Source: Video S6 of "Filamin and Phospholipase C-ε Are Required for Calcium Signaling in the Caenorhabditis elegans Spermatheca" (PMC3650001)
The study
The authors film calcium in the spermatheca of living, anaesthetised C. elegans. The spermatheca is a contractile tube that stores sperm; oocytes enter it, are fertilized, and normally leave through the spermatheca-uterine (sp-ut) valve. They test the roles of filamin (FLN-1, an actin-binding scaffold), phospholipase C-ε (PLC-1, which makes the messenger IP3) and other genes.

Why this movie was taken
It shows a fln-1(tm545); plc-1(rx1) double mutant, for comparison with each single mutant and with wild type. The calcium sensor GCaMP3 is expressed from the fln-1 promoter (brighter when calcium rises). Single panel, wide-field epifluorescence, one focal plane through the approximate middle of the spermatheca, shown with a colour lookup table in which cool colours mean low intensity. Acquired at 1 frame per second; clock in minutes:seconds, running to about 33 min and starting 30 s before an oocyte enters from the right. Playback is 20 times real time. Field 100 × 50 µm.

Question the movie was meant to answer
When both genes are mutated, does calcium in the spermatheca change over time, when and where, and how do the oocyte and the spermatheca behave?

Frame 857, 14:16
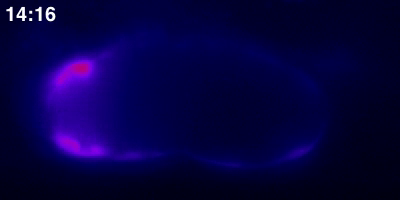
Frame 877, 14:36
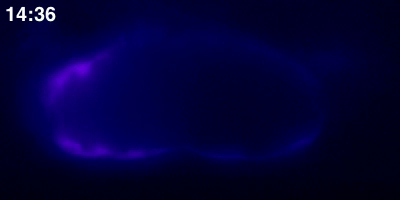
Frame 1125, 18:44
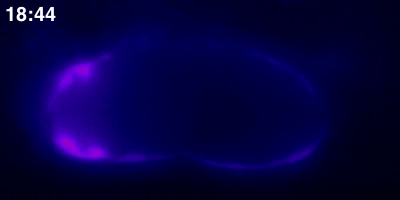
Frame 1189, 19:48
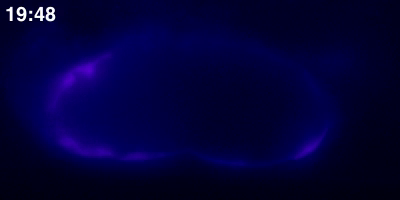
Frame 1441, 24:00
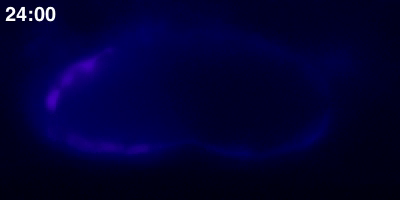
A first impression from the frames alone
Three regions change calcium mode within about 40 s: fast firing ends as two sustained signals switch on at opposite ends. Seen: the last fast paired transient is at 19:36 to 19:40, the valve-end spot comes up between 19:56 and 20:04, and the distal patch roughly doubles between 20:08 and 20:16. The facing valve-side walls then stay level for about five minutes. Nothing visible travels between the ends. The notes treat these as separate changes; their timing suggests, as inference, a common cause such as a change in tension, in a diffusible messenger or in neural or hormonal input, or a slight focus change shared by all regions. It occurs once, so chance is a real alternative.

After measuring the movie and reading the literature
Three calcium changes coincide once, cause unknown
In one mutant worm, pulsing calcium near the exit of the sperm-storage organ stopped within about half a minute of two steadier calcium rises at the organ's opposite ends, and a single occurrence cannot tell a shared cause from coincidence.

The cause cannot be tested with this material: there is one event in one animal, no second double-mutant movie, no red reference and no tension measurement. What follows separates what is seen from what is guessed.

Seen. This worm lacks filamin and phospholipase C-epsilon, and its embryo stays trapped in the spermatheca. The walls facing each other beside the valve pulse together about every 32 s. The series ends with two weak events at 19:36-19:40, and the walls are then flat until 25:00. A spot at the valve end rises from 28 to 48 units between 19:56 and 20:04. The distal end, still at its trough at 20:04-20:08, doubles by 20:16. Difference images show two separate compact gains with nothing travelling between. A global refocus or display change fits poorly: the rises are staggered, while the mid-wall, its width and the background hold steady.

A common cause is neither shown nor excluded. Against it, 1 of 2 sustained spot rises comes alone, the distal end falls at 13:40 with the spot unchanged and walls still firing, the valve of the plc-1 single mutant rises with no oscillations to stop, and 3 of 3 oscillation stops in the fln-1 and fln-1;lfe-2 movies bring no end rise. Those animals have other genotypes, so they are imperfect controls.

For it, the only distal rise that my 60 s detector called after entry is this one (1 of 1), although a distal rise at 11:44-12:08 is visible while walls were active. Circular shifting gives p=0.003 for wall stop with distal rise and 0.006 for all three, but 0.13 and 0.17 for pairings with the spot. The event was chosen first, so these values flatter it. The organ also shifts about 1 µm distally just beforehand, which permits a mechanical link; a larger shift near 5:00 brought no lasting distal rise. I put chance at about 60%, a mechanical link at 22%, a shared signal at 10%.

The source paper plots most of this: kymogram 4C' shows the proximal dots ending and the distal streak returning near 1220 s. The passages I read do not discuss it and say that no transients occur in this genotype, which this movie contradicts. The nearest paper opened, PMC7444582, reports a quiet bag with a persistently high valve after gsa-1 knockdown. What is left as new is only the close timing, once. More double mutants with a red reference would settle it.

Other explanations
(a) Shared mechanical cause (about 22%; inference). For: the organ shifts about 1 µm distally before both rises, so lost valve-side contraction could reload the ends; arrest-distal pairing is the tightest (p=0.003). Against: a larger shift near 5:00 had no lasting distal rise, although the spot rose then; 3 of 3 stops in other genotypes show no end rise.
(b) Shared diffusible, neural or hormonal input (about 10%; inference). For: opposite ends, nothing visible travelling. Against: the second spot rise and the S5 valve rise occur alone. No test available.
(c) Refocus, exposure or display change (about 4%). Against: the distal end is at its trough while the spot rises; mid-wall, wall width and background are steady. For: no red reference in this animal, and in GFP control S2 local brightness steps do occur when tissue moves. The paper's GFP and tdTomato controls concern average signal in other animals.
(d) Something else (about 4%).

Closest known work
PMC7444582 (opened), nearest: gsa-1(RNAi) gives a quiet bag while valve calcium stays high throughout (n=5), and loss of gsa-1 or kin-1 removes bag-valve coordination. Same: silent bag with sustained valve-side signal. Differs: a lasting state, not a timed switch; no distal rise; PLC-1 present. PMC3650001 (opened, source): same animal; Fig 4C' displays wall stop and distal return without comment. Left as new: only the timing of the wall stop, spot rise and distal rise in one plc-1; fln-1 animal. PMC7340503, PMC11518831, PMC12645292: titles and openings seen only, not opened.

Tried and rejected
Refocus or display jump. Redistribution of light at the spot: core sum 9438 to 13515, adjacent upper rim nearly unchanged, gap below down 3%. Oscillation stop as a general predictor of end rises: 0 of 3 in S4 and S8. GFP block-step null: dropped, dominated by oocyte motion. Correction: my earlier onset model averaged over pairs; the right chance of any spot-distal pair within 40 s is 10-19%, within 12 s 3-6%. My first verdict, that chance was about 80% likely and every component occurs alone, was too strong and is narrowed. Whether the spot is valve or last bag cell cannot be told in one plane.

